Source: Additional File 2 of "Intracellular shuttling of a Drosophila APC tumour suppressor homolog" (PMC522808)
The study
The authors express the fly APC protein E-APC (dAPC2) tagged with GFP in Drosophila embryos and larval tissue, and use photobleaching (FRAP) on live samples to test how stably the protein is held at its different locations in the cell.

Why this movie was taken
It extends the work from embryonic epithelium to axons. GFP-E-APC is expressed in the eye imaginal disc with the GMR.GAL4 driver. Eye discs and brains were dissected from crawling third-instar larvae and mounted live in PBS. The view is a confocal optical section (100x objective) through the optic stalk, which carries axons from the eye disc to the larval brain; an isolated axon lies at the left. Single panel, greyscale: brightness is GFP-E-APC. A strip 6 µm wide was bleached with the laser across the axons; it is the dark horizontal band in the upper part of the first frame. Time courses were recorded for 5 min after bleaching; the frame interval is not stated, and no clock or scale bar is visible in the frames supplied.

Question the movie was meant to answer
What happens to the GFP-E-APC signal inside and around the bleached strip over time, and what does this say about how mobile or fixed the protein is in axons?

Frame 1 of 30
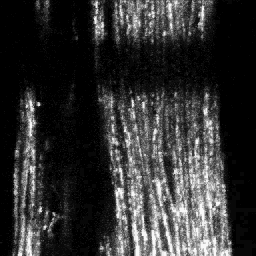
The optic stalk is a bundle of photoreceptor axons running from the eye disc to the larval brain. GMR.GAL4 drives expression in differentiating eye cells, so the axons carry GFP-E-APC made largely in their cell bodies. APC proteins bind β-catenin/Armadillo and help target it for destruction, and they also associate with the cell cortex and cytoskeleton. In axons the protein could be freely diffusing, carried by motors, or held on membrane or cytoskeleton.

The frame shows GFP-E-APC along the whole visible length of the bundle, as parallel streaks with brighter patches rather than an even fill. That suggests local enrichment, though closely packed axons and the thin optical section would also make it patchy. The isolated axon at the left carries signal too.

The laser has just destroyed fluorescence in the 6 µm strip, probably without severing the axons, since the streaks resume on both sides. The strip is nearly empty, with only faint traces, and its edges fade over a short distance, which could reflect the beam profile or early exchange. Free protein should refill the strip evenly from both edges, transport should send discrete particles across, and tightly held protein should leave the gap dark with its borders in place.

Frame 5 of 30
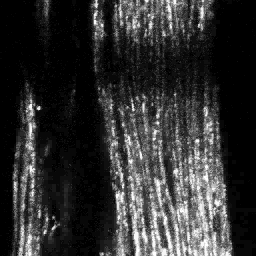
A mobile share of GFP-E-APC is beginning to move along the axons into the bleached strip. Faint streaks aligned with the axons now run into the strip from both sides, clearest in the axon on the bundle's left margin. The middle has about doubled, from roughly 7% to 17% of flank brightness, but remains much darker than the flanks. The axons just beyond the strip on its longer side have dimmed by about a tenth, more than the distant bundle, and the border there is softer. This fits unbleached molecules leaving the flanks as bleached ones take their place, though imaging itself may bleach a little.

The gradual, edge-first return fits diffusion slowed by binding. No bright particle can be followed across the gap, but if the frames are evenly spaced over 5 min they are about 10 s apart, and cargo moving at 0.4 µm/s or more would cross 6 µm within about 15 s, so fast transport could be missed. About 40 s have passed on that spacing. Free cytosolic protein should cross 6 µm within seconds, so repeated binding to membrane or cytoskeleton probably slows it. Many brighter patches outside the strip persist, suggesting that some E-APC is held locally or that binding sites are fixed while molecules exchange.

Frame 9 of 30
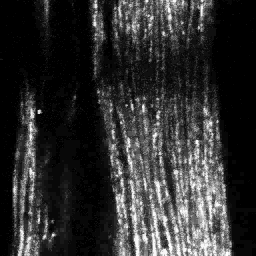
The mobile share of GFP-E-APC keeps spreading into the bleached strip, but slowly. Thin streaks from the shorter side now reach further in along several axons, and a few faint ones span the gap. Its middle has risen to a little under a quarter of flank brightness. If frames are evenly spaced, about 80 s have passed, so the lag adds weight to the idea that binding slows the protein, or that only part of it is free to move. Each axon can refill only along its own length, since its membrane separates it from its neighbours, and this explains the streaked, uneven return.

The isolated axon shows no clear recovery. Its end beside the gap and the speck next to it have together slid away from the gap, the speck by about 0.7 µm since the start, so drift explains the receding end better than outward exchange.

Patches on the left side of the unbleached bundle have slid the same way by up to about 0.8 µm, while those on the right side have hardly moved. A streak that appears to slide along its axon there is therefore moving with its neighbours, as tissue drift would produce, and is not evidence of transported cargo. The patches themselves persist, consistent with anchored E-APC or fixed sites.

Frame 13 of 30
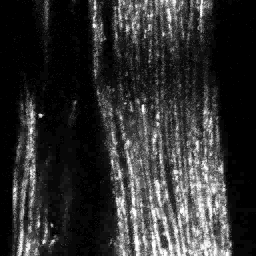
GFP-E-APC keeps seeping along individual axons, and the bleached strip is slowly losing its emptiness without being close to refilled. More faint, grainy streaks now span the gap in the main bundle, and both borders are more gradual, but its middle is still only about 30% as bright as the flanks. The gain since the last note is about the same as in the interval before. If frames are evenly spaced, about two minutes have passed. Recovery this slow fits a mobile pool that repeatedly binds and releases, though how much is permanently held cannot be judged until the signal levels off.

Several bright patches persist as the gap fills. Those on the right side of the bundle stay nearly in place, while those on the left, including some just beyond the strip on its longer side, have slid together by up to about 1 µm away from it. They probably mark anchored E-APC or stable binding sites with exchanging molecules, carried along as the axons themselves shift. No bright particle can be followed across the gap, although the frame spacing would hide fast cargo.

The isolated axon's lower segment and nearby specks have shifted away from the strip together, so drift could explain its receding end better than outward exchange.

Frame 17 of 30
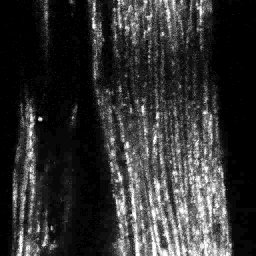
GFP-E-APC continues to enter the bleached strip at a steady, low rate. The faint streaks crossing it in the main bundle are more continuous along several axons, and its middle has risen to about a third or slightly more of flank brightness, as large a gain as in the previous interval. If frames are evenly spaced, a little under three minutes have passed. Freely diffusing protein should have evened out over 6 µm long before this, so much of the E-APC is probably bound, either held for minutes or released only slowly. Recovery shows no sign of levelling off, so the size of any permanently held share remains open.

In the unbleached bundle, the larger patches keep their identity while the fine grain around them flickers, consistent with stable binding sites. Patches on the left side continue to slide together away from the strip, so the axons themselves are shifting. No particle can be followed into the strip.

The isolated axon's gap remains dark. Its lower segment and the adjacent speck shifted together again, supporting drift as the cause of its receding end.

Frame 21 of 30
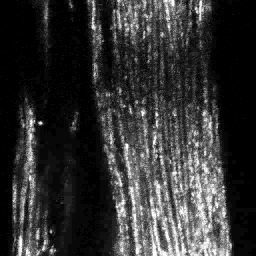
GFP-E-APC is still entering the bleached strip in the main bundle, perhaps somewhat more slowly than before. The middle rises to nearly 40% of flank brightness, a smaller gain than in the last interval but larger than the frame-to-frame flicker. If frames are evenly spaced, about three and a half minutes have passed. A slowing refill is expected as the difference in concentration between flank and strip shrinks, and the flank just beyond the strip on its longer side remains dimmer than at the start, as if it has supplied protein. The slowing alone therefore does not reveal an immobile pool.

In the unbleached bundle, the larger patches persist while the grain between them changes, as expected of E-APC concentrated at stable sites. No particle can be followed into the strip.

The isolated axon's lower segment, the adjacent speck and the nearby short streak moved away from the gap together again. Patches in the left part of the main bundle slide the same way, by as much as about 1.7 µm since the start, while its right part has moved much less. The drift is therefore graded across the tissue, which makes local tissue movement likelier than transport.

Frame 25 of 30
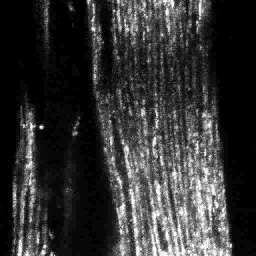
GFP-E-APC continues to refill the main bundle slowly. The same fine streaks cross the bleached strip and are slightly stronger. Its middle reaches about 40% of flank brightness, still darker than either flank, and the gain since the last note is modest but consistent with the steady climb before it. If frames are evenly spaced, about four minutes have passed. No plateau has appeared, so the data fit either nearly all of the protein moving very slowly because it keeps rebinding, or a mobile share of about half exchanging over a couple of minutes beside a more stable one.

In the unbleached bundle, elongated patches keep their outlines along the axons, even where the left side slides, as expected if E-APC is concentrated at stable sites on membrane or cytoskeleton. No particle can be followed into the strip.

The isolated axon's gap is still almost empty. Its neighbouring speck and short streak have again crept away from the gap, consistent with local drift. Because this axon may also have left the optical plane or been damaged, its lack of recovery is weaker evidence for anchoring than the bundle's slow return.

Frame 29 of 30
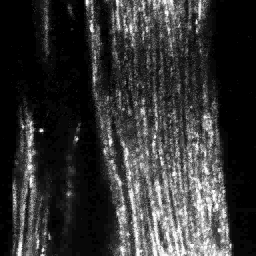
GFP-E-APC in the main bundle is still creeping into the bleached strip near the end of the recording. Its middle has gained a little again and stands just over 40% as bright as the flanks, with no plateau. If frames are evenly spaced, nearly five minutes have passed. The movie therefore supports slow exchange along the axons, with protein bound for much of the time, but it ends too early to show whether a share is permanently held.

Recovery differs between axons. The one on the bundle's left margin now carries signal through most of the strip, at over 80% of its own flank, having filled mainly from the shorter side. Its residual signal at the start was only about a seventh of the flank, so less complete bleaching cannot explain most of the gain. Less binding is possible, though this side of the bundle has also slid lengthwise and slightly sideways. In the unbleached bundle, the larger patches persist, consistent with stable attachment to membrane or cytoskeleton, and no particle can be followed into the strip.

The isolated axon's gap stays almost empty. The nearby speck and short streak shifted away from it again, while a faint beaded process moved with them and became clearer, fitting local drift and a changing focal plane.

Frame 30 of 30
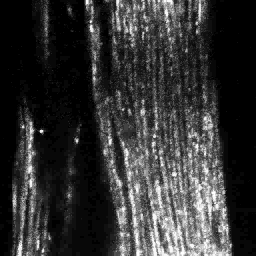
GFP-E-APC has not visibly redistributed over this last single-frame step, about 10 s if frames are evenly spaced. The bleached strip keeps the same faint streaks and a middle darker than both flanks, and the differences along individual axons are no larger than flicker. In the unbleached bundle, the elongated patches and a compact bright spot between them keep their places while the fine grain changes, so E-APC there is probably concentrated at fixed sites on membrane or cytoskeleton. One step cannot show whether molecules at those sites exchange.

Over the whole movie, the middle of the strip climbed from about 7% to about 45% of flank brightness, edges first, and was still rising at the end. This supports slow movement along axons limited by binding. Whether part of the E-APC is permanently anchored is left open, because nothing levelled off. No particle could be followed across the strip, although fast carriers, or ones too small or dim to see, are not excluded.

The isolated axon's gap stays almost empty, and its neighbouring speck and short streak drift slightly further from it.

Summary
Photoreceptor axons carry GFP-E-APC from the eye disc through the optic stalk, and the protein can reach the bleached strip only along each axon. The middle of the strip in the main bundle starts at about 7% of flank brightness. It climbs to about 22% by frame 9, 33% by frame 17 and 44% by frame 30 (about 80 s, under 3 min and 5 min if frames are evenly spaced). The edges fill first, the flank beyond the strip on its longer side dims by about a tenth, and the climb slows but never levels off. This fits protein that moves along axons while repeatedly binding and releasing. As a rough estimate, one pool diffusing at about 0.03 µm²/s would do, far below what free cytosolic protein should show. The binding partner cannot be seen here. Many larger patches persist, consistent with E-APC concentrated at stable sites.

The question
The movie answers it partly. GFP-E-APC is mobile, but slowly so, and has regained less than half of flank brightness in five minutes. Nearly all of it may be moving slowly, or about half may exchange over a couple of minutes beside a more stable pool. The recording fits both about equally well, so permanent anchoring is not shown. In the companion embryo recording, two bleached epithelial spots regained roughly 70–80% of their peak signal in five minutes, but they are smaller than the strip, so the rates are not directly comparable. No particle could be followed across, but frames about 10 s apart would miss fast cargo. The isolated axon's gap stays almost empty, which fits tight retention, though focus or damage could contribute. A longer recording with free GFP as control would decide.

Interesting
1. The tissue shears. From frame 1 to 30 the isolated axon's lower border and the nearby speck and streak shift roughly 2–3 µm, and the upper segment extends the same way, so the gap moves and narrows only somewhat at its soft edges. Patches on the left side of the unbleached bundle slide with them by about 1–2.4 µm, while most on the right move under 0.5 µm. Sure of the graded drift; tissue relaxation is likeliest, axon stretch or retraction possible. A membrane marker and z-stacks would test it.

2. The axon on the bundle's left margin refills far more than its neighbours, from about a seventh to over 80% of its flank, mainly from the shorter side. It may bind less E-APC. Its faint starting trace is too small for incomplete bleaching to explain the gain, but drift or a change of focal plane could add to it. Sure of the difference, unsure of the cause; repeat bleaches of single labelled axons, with free GFP as control.

3. Bright patches persist, even where they slide with their axons. They could be cortical or microtubule-associated clusters, or just axon swellings. In rat dendrites, mammalian APC2 forms clusters on microtubule bundles, and their turnover changes when microtubules or actin are disrupted (PMC6050278). Moderately sure they persist; bleach single patches, co-label membrane, microtubules and Armadillo, and depolymerise microtubules or actin.

